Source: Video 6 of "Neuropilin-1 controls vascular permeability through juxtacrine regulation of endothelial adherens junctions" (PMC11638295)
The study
The authors delete NRP1, a VEGFA-binding co-receptor of VEGFR2, in endothelial cells or in the whole mouse, and test what this does to VEGFA-induced vascular leakage in different tissues.

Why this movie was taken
It tests an antibody that blocks VEGFA binding to NRP1, in mice lacking NRP1 only in endothelial cells (Nrp1 iECKO). The antibody was given intradermally in the ear 24 h earlier; a companion movie uses isotype control antibody. Live ear dermis of a sedated mouse is filmed by single-photon intravital microscopy. The pseudocolour shows intensity of circulating 2000 kDa FITC-dextran, which marks the vessel lumen and any tracer outside it. About 0.1 µl VEGFA is microinjected into the dermis. Single panel; frame interval, injection time and scale are not stated.

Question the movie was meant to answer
After VEGFA injection, does dextran appear outside the vessels, and if so where, when and how much?

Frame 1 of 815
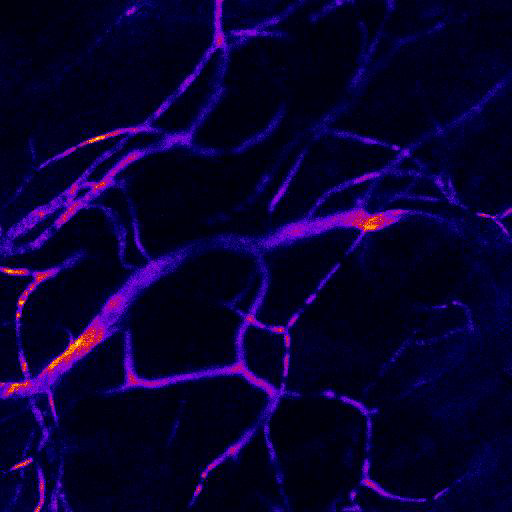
The ear's dermal microcirculation is intact and holding its tracer: 2000 kDa dextran fills a broad vessel, probably a collecting venule, and the narrow capillaries and small venules joining it, while the interstitium between them stays nearly dark. Dextran this large scarcely crosses a resting endothelium, whose VE-cadherin junctions seal neighbouring cells. Broken, beaded signal in the thinnest branches probably reflects blood cells displacing labelled plasma, and the uneven brightness along the broad vessel partly reflects its depth in the focal plane, so neither indicates leakage.

In skin generally, VEGFA activates endothelial VEGFR2, and Src-family signalling then loosens junctions, mostly in capillaries and postcapillary venules, letting plasma escape. NRP1 binds VEGFA too and can shape this response from within the endothelial cell, or from a neighbouring cell that presents VEGFA to VEGFR2. Here endothelial cells have lost NRP1, but perivascular and other dermal cells should still carry it. The blocking antibody, given a day earlier, should stop VEGFA binding to that remaining NRP1, so the coming injection asks whether it still influences leakage.

No focal dextran cloud sits beside any vessel, only a very faint haze among the dim vessels on one side, probably out-of-focus signal. This is the low-leak baseline for judging the VEGFA response.

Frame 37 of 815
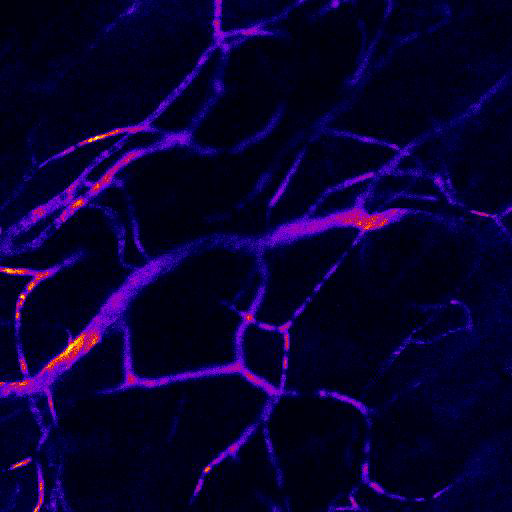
The endothelial barrier is still holding: the interstitium beside the broad vessel and its branches stays as dark as at the start, with no dextran cloud or widening halo at any vessel wall. The faint haze near the dim vessels has not grown, which supports reading it as background rather than leakage.

Blood is still flowing. The gaps in the beaded capillary signal change position from frame to frame, as expected if blood cells are passing and displacing labelled plasma. The brightest stretches of the broad vessel also lengthen, shorten and shift without a trend, probably because streams of plasma and cells mix differently where branches join, along with small changes in focus.

Nothing here shows whether VEGFA has been injected yet, so the lack of leakage cannot be credited to the antibody or to NRP1 loss. It does show a stable, perfused baseline, so poor tracer delivery would not explain it.

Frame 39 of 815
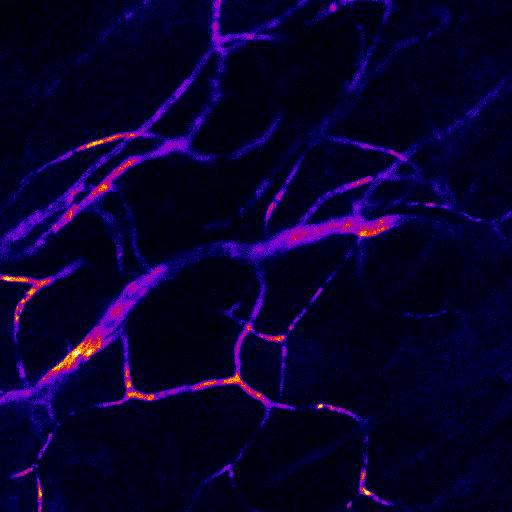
The dermis has been mechanically disturbed, but its vessels still retain the dextran. Within two frames, the network shifts unevenly: the capillary mesh below the broad vessel moves farther than the upper branches, so the tissue has bent or stretched and not simply slid. The mesh also becomes sharper and brighter while nearby fine branches fade, best explained by vessels tilting into and out of the focal plane, though changing plasma flow may add to it. The faded branches therefore need not have closed or lost perfusion.

Such an abrupt distortion could come from the needle or from injected fluid pushing on the dermis, making this a possible time of VEGFA delivery. Movement of the ear could do the same, and no needle is visible.

The brighter mesh keeps well-defined edges and the interstitium around it stays dark, so its extra signal is luminal. Even if VEGFA has just arrived, this is too early to judge the antibody's effect.

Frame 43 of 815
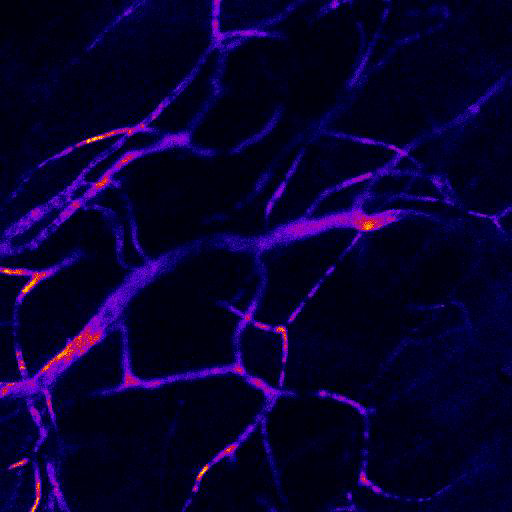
The dermis springs back after its jolt, and its vessels continue to retain the dextran. Within four frames the whole network returns almost exactly to where it lay at frame 37: the lower capillary mesh, which had been pushed farthest from its resting place, travels back farthest, while the upper branches first overshoot and then follow. The tissue therefore behaved elastically, as if briefly pressed and released, and is not under growing strain. A needle touching the ear could do this, but so could a single movement of the animal, so VEGFA delivery remains unproven.

The mesh capillaries lose the extra sharpness and brightness they gained during the jolt and look as they did before it, while branches below them and the paired small vessels joining the broad vessel become more continuous again. Such a full reversal fits a focal plane that tilted and returned better than vessels constricting or newly opening, and supports the earlier view that faded branches had not closed.

The softened mesh edges could be mistaken for early leakage, but the capillaries dim as they blur and no dextran cloud spreads into the surrounding interstitium.

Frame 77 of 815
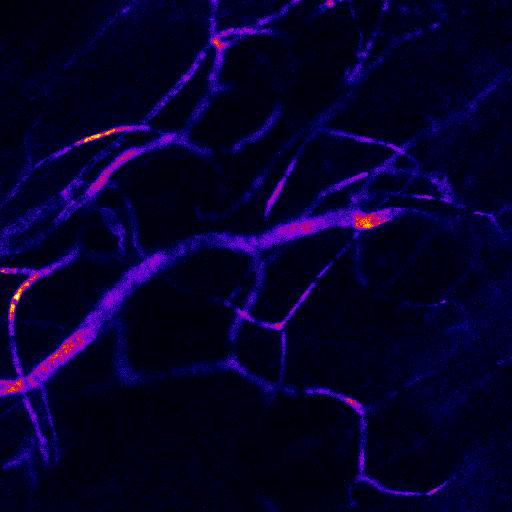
The dermis has been bent abruptly a second time, and its vessels still hold the dextran. After springing back from the first jolt, the network stayed almost still for most of this interval; the new distortion begins only in the last few frames. The mesh below the broad vessel shifts and fades to well under half its brightness, and the branches beneath it disappear, while the middle of the broad vessel becomes clearer.

The faded mesh capillaries look blurred and broad, which fits tissue tilting out of focus better than constriction, which should narrow them. Local compression from a needle or injected fluid could also reduce their perfusion, so neither is excluded. A second push on the tissue makes this another candidate for VEGFA delivery, though ear movement remains possible.

Before the shift, short dark gaps appeared and refilled in one connecting capillary, probably passing blood cells. No dextran cloud surrounds any vessel, so there is still no visible leakage.

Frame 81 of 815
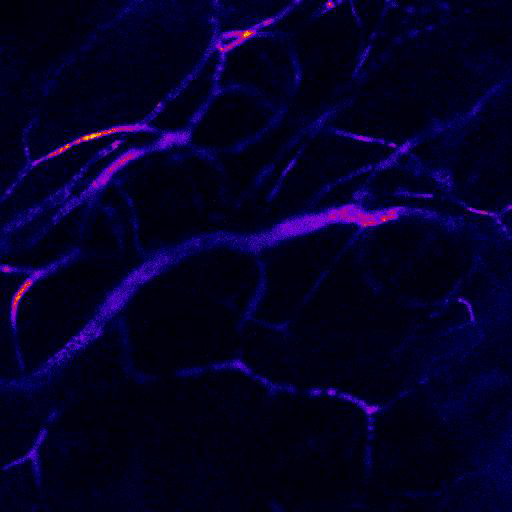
The second disturbance is still moving through the dermis, and the endothelium keeps its dextran inside the vessels. The optical plane now cuts different parts of the network. One end of the broad vessel dims across its whole width, the mesh capillaries below it fade, and two capillaries crossing that end drop out. Meanwhile, curved capillaries appear around a dark, rounded area near the upper branches, and a forked capillary appears near the dimmed end. Gains and losses together fit tissue tilt better than a general fall in perfusion, and the curved capillaries were probably already there at another depth.

The dimmed end also looks mottled, and some thin branches are beaded, probably because blood cells break up the labelled plasma. Local compression slowing flow could add to this, but the frames cannot establish it.

The faint haze at the tissue's dim side remains diffuse and is not centred on any vessel wall, so it does not indicate leakage. VEGFA delivery is plausible here but still not shown.

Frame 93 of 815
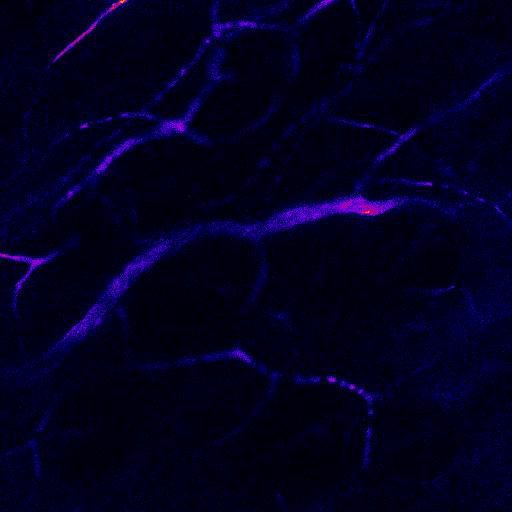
The whole network loses signal while the endothelium still retains its dextran. The second disturbance does not rebound: across the field the mean signal is now only about half of what it was before frame 71, with the mesh and the broad vessel's lower end hit hardest but its far end dimming too. Blood cells and plasma beads still change place in the capillaries, so flow has not stopped. Fluid or a needle lifting the tissue out of the focal plane would explain this, and makes these frames a strong candidate for VEGFA delivery; pressure squeezing vessels could add to it, but no needle or injected fluid is visible.

Flow also redistributes. The curved capillary near the upper branches carries an almost unbroken, tracer-rich column at first, then breaks into short plasma segments separated by dark gaps, probably red cells. Another capillary, beyond the upper branches, changes the opposite way, from faint beads to a continuous bright column. Uneven partitioning of red cells at branch points does this in microvessels generally.

Just before the current frame, the dermis shifts again, this time with most of the network moving together. No vessel wall gains a spreading dextran cloud.

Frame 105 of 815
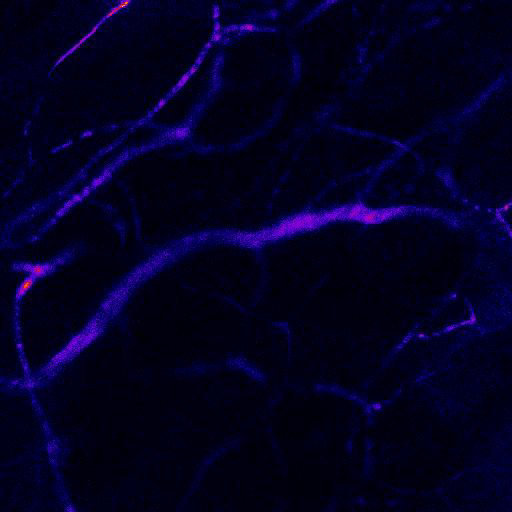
The dermal vessels keep their dextran while blood cells pass through and the tissue slides out and back. The common shift continues briefly, then the dermis stays nearly still, so flow can be read directly: the short capillary between the two upper junctions breaks into plasma beads, then refills within a few frames as a continuous, brighter column. The vessel holds its position and its neighbours stay in focus, so a train of red cells followed by a cell-poor stretch of plasma explains this better than constriction.

Just before the current frame the network jumps back to within a few pixels of where it lay at frame 91. The curved capillaries near the upper branches return, and a long capillary reappears across the previously dimmed end of the broad vessel, while the lower mesh fades. Such reversibility strengthens the case for tilt over closure. The general dimming has not recovered, however, so something still holds the tissue at a different depth. Repeated pushes with lasting displacement fit needle handling or injection better than a passing movement, but delivery is not shown.

The newly visible capillaries are crisp or beaded, with dark interstitium beside them, so their added signal is luminal and not leaked tracer.

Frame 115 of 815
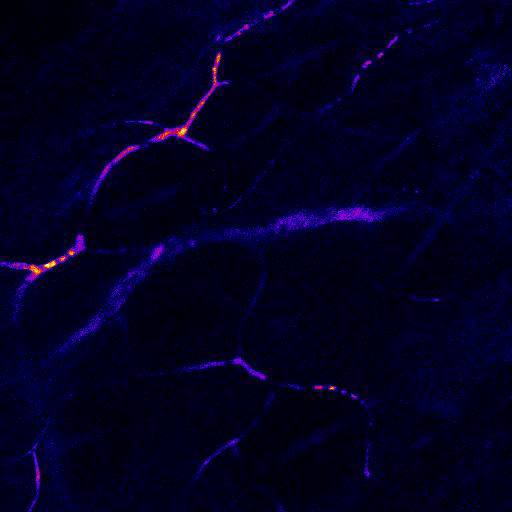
The endothelium still confines its dextran to the lumen while the dermis swings into a new optical plane. At first the tissue barely moves, and the limb of the forked capillary that descends toward the broad vessel changes from dim and beaded to a continuous tracer column, probably as cell-poor plasma replaces red cells. Then the plane changes quickly and keeps drifting. The fork, one upper branch and the lower capillary mesh sharpen and brighten, showing that the faded mesh had not closed, while several neighbouring vessels vanish.

The broad vessel dims, looks narrower and turns patchy. An optical section grazing its edge, with blood cells interrupting the plasma, explains this better than constriction, although pressure from injected fluid could also slow or squeeze it.

The brightest capillaries keep crisp walls against dark interstitium, so their gain is not leakage. A faint diffuse patch appears far from them, beyond the upper branches; it may be an out-of-focus vessel, and only persistence or spread would suggest escaped tracer. VEGFA delivery remains undated.

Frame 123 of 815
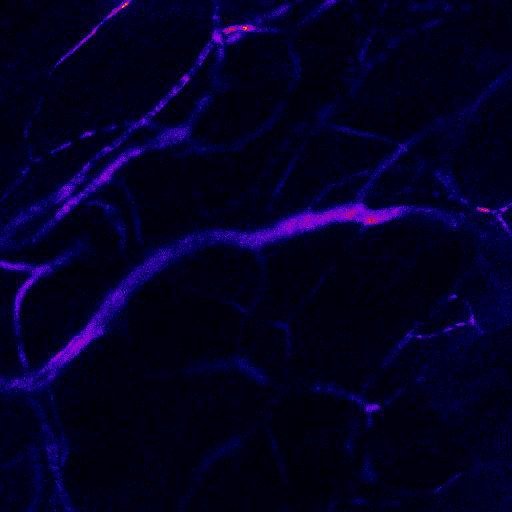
The dermis swings back abruptly, and the broad vessel is again cut across its full width, with a continuous dextran column. After several nearly still frames, most of this recovery happens in a single frame step. Such a fast return supports the grazing section proposed earlier and argues against VEGFA-driven constriction, although relief of local pressure could also help restore perfusion.

The new depth shows how the network connects. The fork's descending limb runs into the broad vessel, and another branch joins it farther along, fitting a collecting venule, though flow direction is not resolved. Just after the shift, dextran is concentrated near the top of that limb; a few frames later it fills the limb evenly, probably as plasma moves through and focus settles.

The endothelium still shows no leak. The diffuse patch beyond the upper branches is gone and a vessel now runs close by, favouring out-of-focus signal over escaped tracer. The lower mesh blurs and dims without a spreading cloud. The time of VEGFA injection remains unknown.

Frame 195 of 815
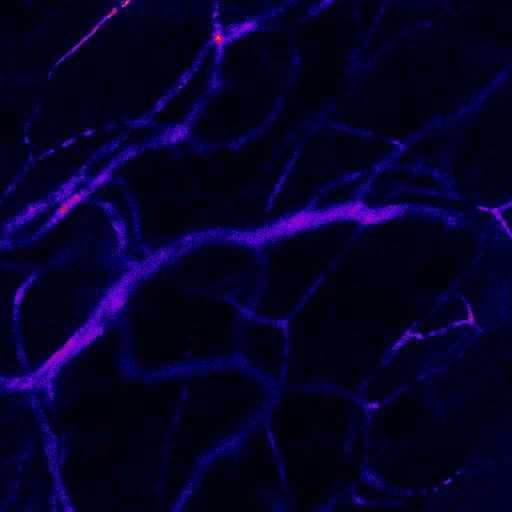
The endothelium begins to leak. From about frame 140, soon after the last jolt, a soft dextran haze appears where the two curved small vessels meet the broad vessel; it first looks like a bulge at their junction, then spreads into the interstitium on that side. The wedge between the fork and the broad vessel, dark at frame 123, also brightens steadily, by about a third. Interstitium on the other side of the broad vessel and farther along it stays flat, so this is not a general brightening. In mouse ear skin, VEGFA opens venules and capillaries after a lag of about two minutes (PMC6048163), so a local, gradual onset at small-vessel junctions fits a VEGFA response. The jolts at frames 77-121 then become the probable time of delivery, though no needle is seen.

The dermis meanwhile settles slowly. The lower mesh emerges, a connecting capillary sharpens, and a blurred branch becomes traceable to the broad vessel's flank. These separate branches return together, so relaxing tilt explains them better than new perfusion, and it may contribute some blur to the haze. The broad vessel shows no clear widening.

One arm of the fork fades, returns and fades again, probably as blood cells pass.

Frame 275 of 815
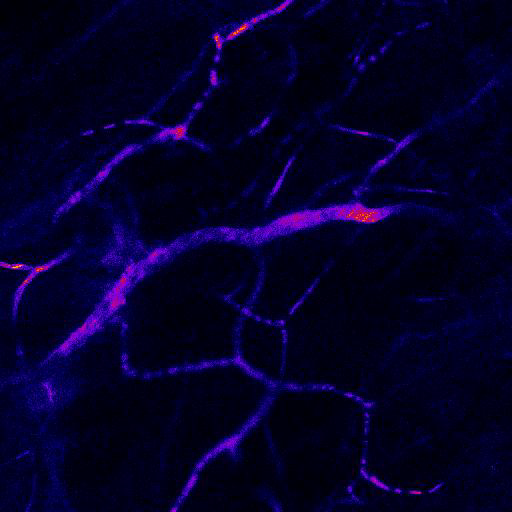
The endothelium is now leaking at a second site, where the broad vessel meets the small branches at its lower end. Tracer begins to gather there at about frame 185, and before the latest shift, while these vessels barely move, it builds to roughly three times its starting level around the junction. The first site grows too: haze fills the space inside the curved vessels, and the wedge between the fork and the broad vessel keeps brightening. All of this develops in a still field, so defocus cannot easily explain it, and the interstitium of the lower mesh stays dark. In skin generally VEGFA opens junctions at discrete sites along venules and capillaries, letting plasma carry tracer out locally, which is the pattern here.

The dermis then tilts abruptly. The fork's descending limb fades and the lower mesh sharpens into beaded capillaries, showing that blood cells pass through it. The branch bending to the broad vessel's flank proves narrow once in focus. The haze at both sites survives the change of plane, surrounding a short, still-defined vessel segment at the lower junction. That supports tracer spread through the tissue over blurred vessels.

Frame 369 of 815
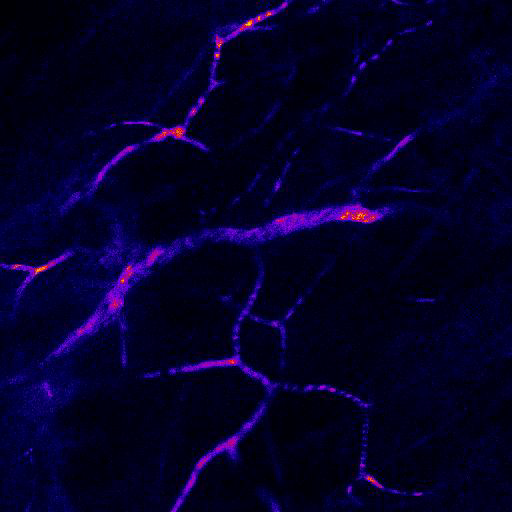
Leakage continues, but more slowly. In the wedge between the fork and the broad vessel, dextran keeps accumulating and is now more than twice its level before the leak began. At the lower junction and inside the curved vessels the haze has nearly levelled off, while tissue around the small vessels below that junction brightens gradually, so tracer is spreading or more openings are adding to it. In ear skin, a plateau outside the wall is taken to mark closure of a leak point (PMC6048163); slowing here may be early resealing, though loss into surrounding tissue could also balance a continuing leak.

The leak stays confined to one part of the network. The interstitium among the mesh capillaries remains dark, even though flow there is visible: the mesh limb leading toward the broad vessel dims, then refills as a bright column, probably cell-poor plasma, while its bend fades, perhaps through slight tilt.

A small focal shift ends the interval. One mesh capillary sharpens into beads between blood cells, and the haze around the curved vessels drops partly but does not vanish. Depth therefore affects how bright it looks, but extravasated dextran remains in both planes.

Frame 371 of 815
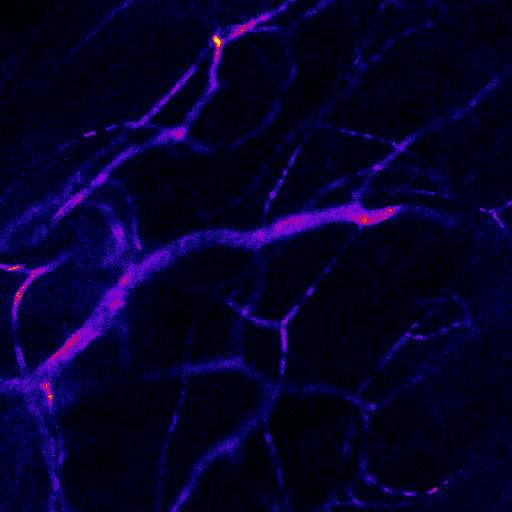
The leaked dextran stays in the tissue as the dermis moves in depth. Within two frames, with little sideways shift, the lower junction comes into focus: the broad vessel, the fork's descending limb, the short bright segment and a branch running away below all converge there. Their lumens are now separable, yet a diffuse cloud still flanks the short segment and is as bright as before the move. Inside the curved vessels, too, both walls sharpen while the space between them and the fork stays filled. If haze were only blurred vessels, sharper focus should have darkened these gaps, so this is better evidence for extravasation.

The broad vessel looks fuller and more continuous while the lower mesh blurs and thin capillaries appear crossing it, so the section has moved to another layer of the plexus. That explains the change better than VEGFA-driven dilation or sudden recruitment of capillaries.

Because leakage was already under way, this movement cannot have delivered the VEGFA that started it. It looks like ear movement or handling, as the tissue returns to nearly the same position afterwards.

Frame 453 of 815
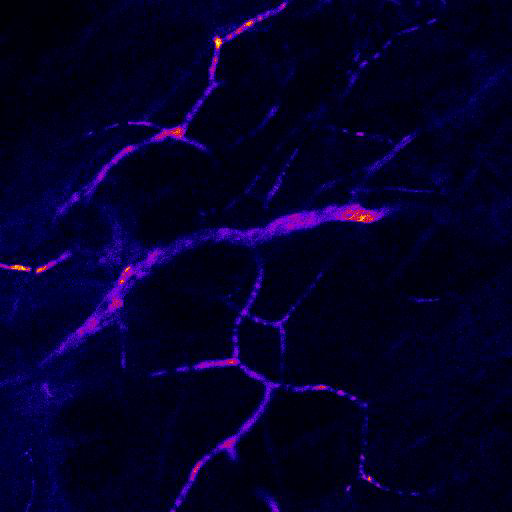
The leak reaches a plateau. While the dermis lies nearly still, the dextran in the wedge between the fork and the broad vessel stops rising and the cloud at the lower junction fades a little, while haze inside the curved vessels creeps up and the tissue around the small vessels below the junction continues to brighten. The endothelial openings have probably largely resealed, leaving tracer to spread; a slow leak balanced by dispersal would look similar. In ear skin, VEGFA-induced leakage of this dextran is likewise transient, ending within minutes (PMC6048163).

Blood keeps redistributing: one limb of the small loop between the upper junctions brightens, fades to beads and refills, as cell-poor plasma and red cells alternate. Lengthwise streaks come and go inside the broad vessel, fitting tributary streams that run side by side before mixing.

Late in the interval the tissue swings in depth twice in opposite directions. First the small vessels below the lower junction and the distant loop sharpen; then these fade, the fork's descending limb vanishes and the lower mesh becomes crisp against dark interstitium. The extravascular haze on the leaking side remains through both swings, so it is not tied to any one focal plane.

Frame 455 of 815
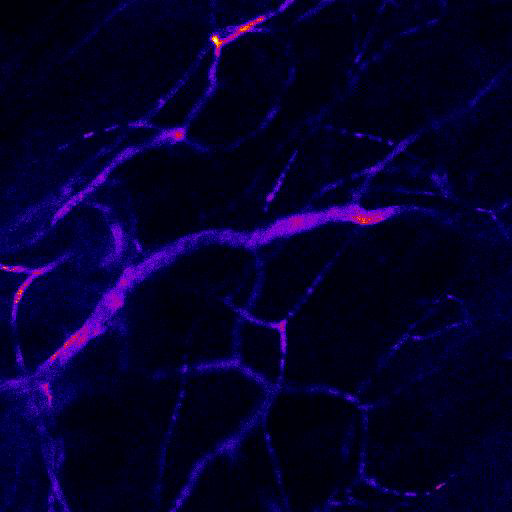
The leaked dextran is still in place when the dermis returns to the layer seen after the shift at frame 371, making a like-for-like check possible. The same vessels reappear: the fork's descending limb, the short bright segment, the branch below, the curved vessels and the loop limb between the upper junctions. The broad vessel's tapered lower end again reaches the junction, while the lower mesh blurs and thin capillaries cross it. Recovery within two frames, with little sideways movement, confirms tilt over VEGFA-driven constriction or recruitment.

In this matched layer the haze inside the curved vessels and in the wedge beside the fork is about as bright as it was at frame 371, and the cloud at the lower junction is slightly fainter. The endothelium has therefore added little net tracer over the quiet period: the leak was real but has mostly stopped growing. Tissue around the small vessels below the junction is somewhat brighter, probably from spread.

Repeated swings between the same two layers suggest ear movement or handling. Coming after leakage began, they cannot date its VEGFA trigger.

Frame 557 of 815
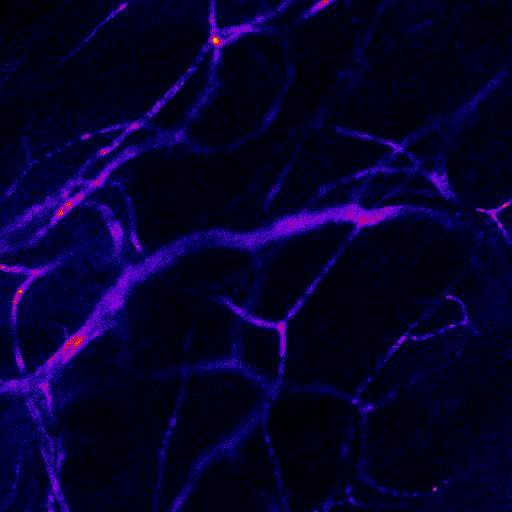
The barrier looks largely restored, but dextran that escaped earlier remains in the tissue. Over this long, nearly still period the wedge between the fork and the broad vessel holds a constant level, the clouds inside the curved vessels and at the lower junction soften slightly, and a faint haze becomes noticeable on the outer side of the upper branches. A wider, flatter distribution without a rising source fits tracer spreading through the interstitium after openings close; a new small leak from the upper branches is also possible. The rest of the field, including the lower mesh, stays dark.

Slow drift in depth changes which small vessels show. The set below the broad vessel softens as fine capillaries near the upper branches and at the far side sharpen. Flow adds to this: the capillary alongside the upper branch gains tracer early, then alternates between continuous and beaded, and a thin curved capillary fills and partly fades, fitting passing red cells and plasma. A branch running away from the lower junction also emerges beside the short segment, within the cloud.

A soft-edged triangular patch brightens where capillaries meet near the broad vessel's far end. It was faintly present before and does not spread, so it is probably a blurred branch point.

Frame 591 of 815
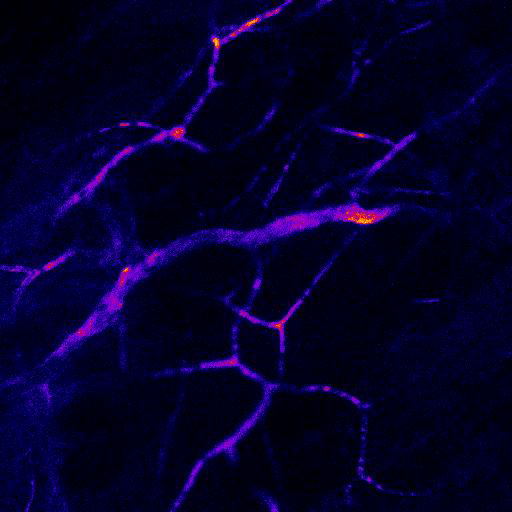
Leaked dextran remains in the tissue through another disturbance, this time in two opposite phases. After a still period, the broad vessel dims and blurs while the far-side capillaries and the paired small vessels above the fork brighten. Within a few frames the tissue swings the other way: the lower mesh and a capillary linking it to the broad vessel sharpen, while the fork's descending limb and the curved vessels fade. At both extremes the wedge between the fork and the broad vessel keeps almost the same diffuse signal, and haze persists at the curved vessels and the lower junction, although each dims in the plane farthest from it. Blurred lumens should have come and gone with the vessels; tracer filling the interstitium should not.

The triangular patch near the broad vessel's far end behaves differently. It disappears and leaves dark interstitium, which supports a blurred branch point there.

The broad vessel now carries concentrated streaks and patches, including where branches join, probably tracer-rich plasma entering beside red cells. They stay within its walls. A push and rebound by ear movement or handling could cause the swing, and no new leak follows immediately.

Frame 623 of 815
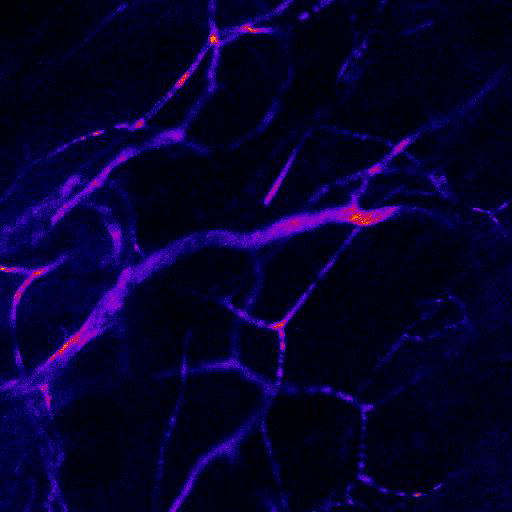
The dermis rebounds into nearly the layer seen around frame 455 and lies almost still, and the earlier leak shows no renewed growth. Most of the return is quick: the fork's descending limb, the curved vessels and the second limb between the upper junctions reappear, and the broad vessel reaches its lower junction again. The lower mesh softens as fine capillaries and a distant loop emerge, so tilt explains the exchange better than VEGFA-driven recruitment.

The extravascular dextran is still there in this layer. The wedge beside the fork and the cloud at the lower junction match their levels before the disturbance, and the haze inside the curved vessels is a little weaker, so tracer is being redistributed and not added. The soft band beside the upper branch is probably an out-of-focus neighbouring vessel, but the tissue around it is also hazier than before the leak.

Once the tissue is still, flow can be read. The fork loses tracer, its side arm almost vanishing, then refills within a few frames while nearby vessels stay in focus, probably as red cells pass and plasma follows. The concentrated streak in the broad vessel's lower end waxes and wanes but stays within the wall, fitting a plasma-rich tributary stream.

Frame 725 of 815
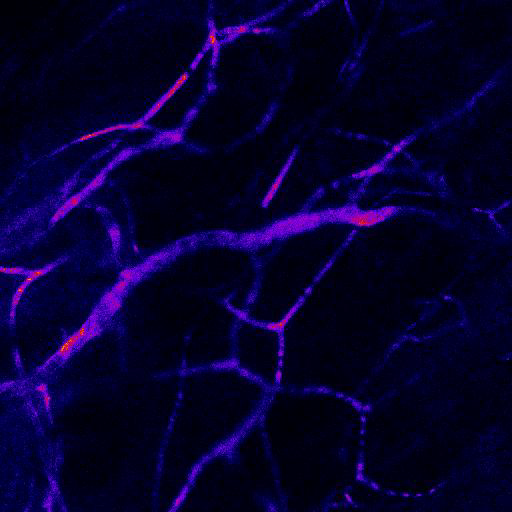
The endothelium adds no clear further leak through a long, nearly still period, one of the better tests so far: sustained openings should let this large tracer keep accumulating. Instead, the wedge beside the fork and the cloud at the lower junction hold steady or fall slightly, and the haze inside the curved vessels keeps thinning. Yet all remain well above their levels before leakage, and the tissue around the small vessels below the junction stays hazy. This is what resealed junctions should leave behind: dextran this large is slow to diffuse and leaves the interstitium mainly by slow lymphatic drainage, as in other tissues. The interstitium among the lower mesh and beside the far part of the broad vessel has stayed dark.

Blood flow changes more than the barrier. The capillary alongside the upper branch thins to sparse plasma beads, then refills as a continuous column; the limb linking it to the upper junction stays dim longer before filling too. Neighbouring vessels remain in focus, so red cells giving way to cell-poor plasma explains this better than constriction and dilation.

The soft band beside the upper branch fades, returns and partly resolves into a thin vessel lying within the surrounding haze.

